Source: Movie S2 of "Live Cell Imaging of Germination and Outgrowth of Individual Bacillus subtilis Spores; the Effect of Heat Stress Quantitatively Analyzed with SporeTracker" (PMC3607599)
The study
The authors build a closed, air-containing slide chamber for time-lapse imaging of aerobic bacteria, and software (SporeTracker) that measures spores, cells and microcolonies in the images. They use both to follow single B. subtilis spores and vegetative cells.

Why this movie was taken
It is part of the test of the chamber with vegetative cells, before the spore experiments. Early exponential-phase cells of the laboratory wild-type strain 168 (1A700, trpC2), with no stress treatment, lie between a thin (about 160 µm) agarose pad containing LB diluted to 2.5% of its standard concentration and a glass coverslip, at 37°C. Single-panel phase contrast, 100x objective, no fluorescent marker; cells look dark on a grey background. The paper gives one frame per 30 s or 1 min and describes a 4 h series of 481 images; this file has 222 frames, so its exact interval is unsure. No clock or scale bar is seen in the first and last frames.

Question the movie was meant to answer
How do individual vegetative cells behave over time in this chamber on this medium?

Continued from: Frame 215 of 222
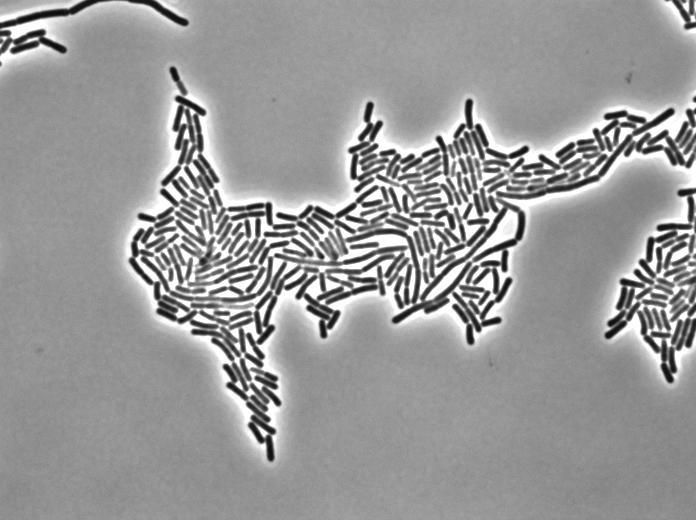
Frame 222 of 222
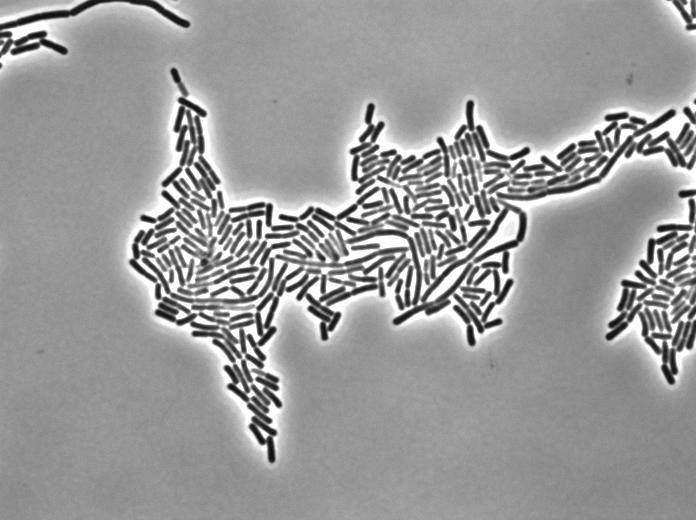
The microcolony stays at a standstill through the end of the movie: outer tips, exposed chains and internal packing hold their places apart from a slight shift of the whole field, so neither net growth nor new separation is measurable over these seven frames. The second cell of the upper left arm pales a little further between dark neighbours, which supports continuing loss of cytoplasm, and so lysis, over a passing focus effect. No other cell clearly follows it, so death is isolated so far. The dark spot in the left bundle also persists, consistent with a cell tilted or overlapping there.

Overall, single cells grew exponentially into mostly single-layer microcolonies, slowed, kept splitting finished septa, and then nearly stopped without visible spores. Exhaustion of the dilute LB is the likeliest cause, but the movie alone cannot exclude oxygen limitation. Most cells stay phase-dark and probably intact, but whether they could resume growth is untested here.

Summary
*Bacillus subtilis* rods grow by inserting wall along their sides, septate at mid-cell, and are later freed when autolysins, mainly LytF, CwlS and LytE, split the shared wall (mechanism known from other work, PMC10653849). In frame 1, a lone rod, three two-cell units and an edge cell are visible. To about frame 32, lineages double in length roughly every 13 frames. At about frame 33 this changes within a few frames to 22-28, in all lineages, and holds to about 59. Growth then slows to a doubling near 75-80 frames between about 81 and 128 and nearly stops by about 143; isolated rods keep the same length to 222.

Wall splitting lags behind growth. Chains form first, kink and buckle under their own elongation, then break into short rods, mostly between frames 62 and 145, turning linked arms into packed, mostly single-layer microcolonies. Tested outer tips stop advancing by about 81, and later growth fills space between the arms. Separation continues to about 203 despite little elongation. One cell pales gradually from about 200, probably by slow lysis. No phase-bright spores appear. Because the frame interval is unsure, these are frame counts, not times.

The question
The movie answers the question partly. It clearly shows that individual cells begin growing in this chamber, divide repeatedly, and remain traceable early on (frames 1-59), then slow and nearly stop as microcolonies (81, 128, 143, 222). Most stay phase-dark and probably intact.

It does not show why growth stops. Exhaustion of the dilute LB is likeliest, but oxygen limitation or accumulated waste remains possible. In the study's movie on full-strength minimal medium, colonies still grow at the last frame, which supports depletion, although they hold less biomass. Absolute doubling times are unavailable. The step at frame 33 most likely reflects a shortened recording interval: at one frame per minute the early rate would be implausibly fast, while the later rate matches the early doublings of 22-31 frames in the movie on 2.5% TSB. A sudden nutrient switch is the alternative. Crowding makes single cells hard to follow after about frame 100, and a probable disturbance (128-129) complicates the timing of separations. Viability is untested.

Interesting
Chains persist among separated sisters. Long chains remain in the bundles and at the far field edge at frame 222, beside short rods. In other work, SigD drives autolysin genes and separated, motile cells (PMC13277317), and *lytF* is in its regulon; unequal SigD activity could explain this mix. The mix is clear, the cause a guess. A *lytF* reporter with a membrane dye would distinguish unsplit chains from undivided filaments.

Separated rods end shorter. Exposed rods at 132-222 are clearly shorter than those in frame 1, suggesting division continues on less mass growth. I am fairly sure of the shortening, less of the mechanism. FtsZ and membrane labels, *ugtP* mutants, and fresh medium supplied by flow would test it.

One cell pales alone at an exposed site, over some 20 frames (about 200-222). Lysis is probable, and its slowness suggests leakage through a weakened wall more than a sudden burst; autolysins, prophage induction or random wall failure could each cause it. Propidium iodide would test membrane rupture, and prophage-cured or autolysin-mutant strains, with many more cells, would test the cause.

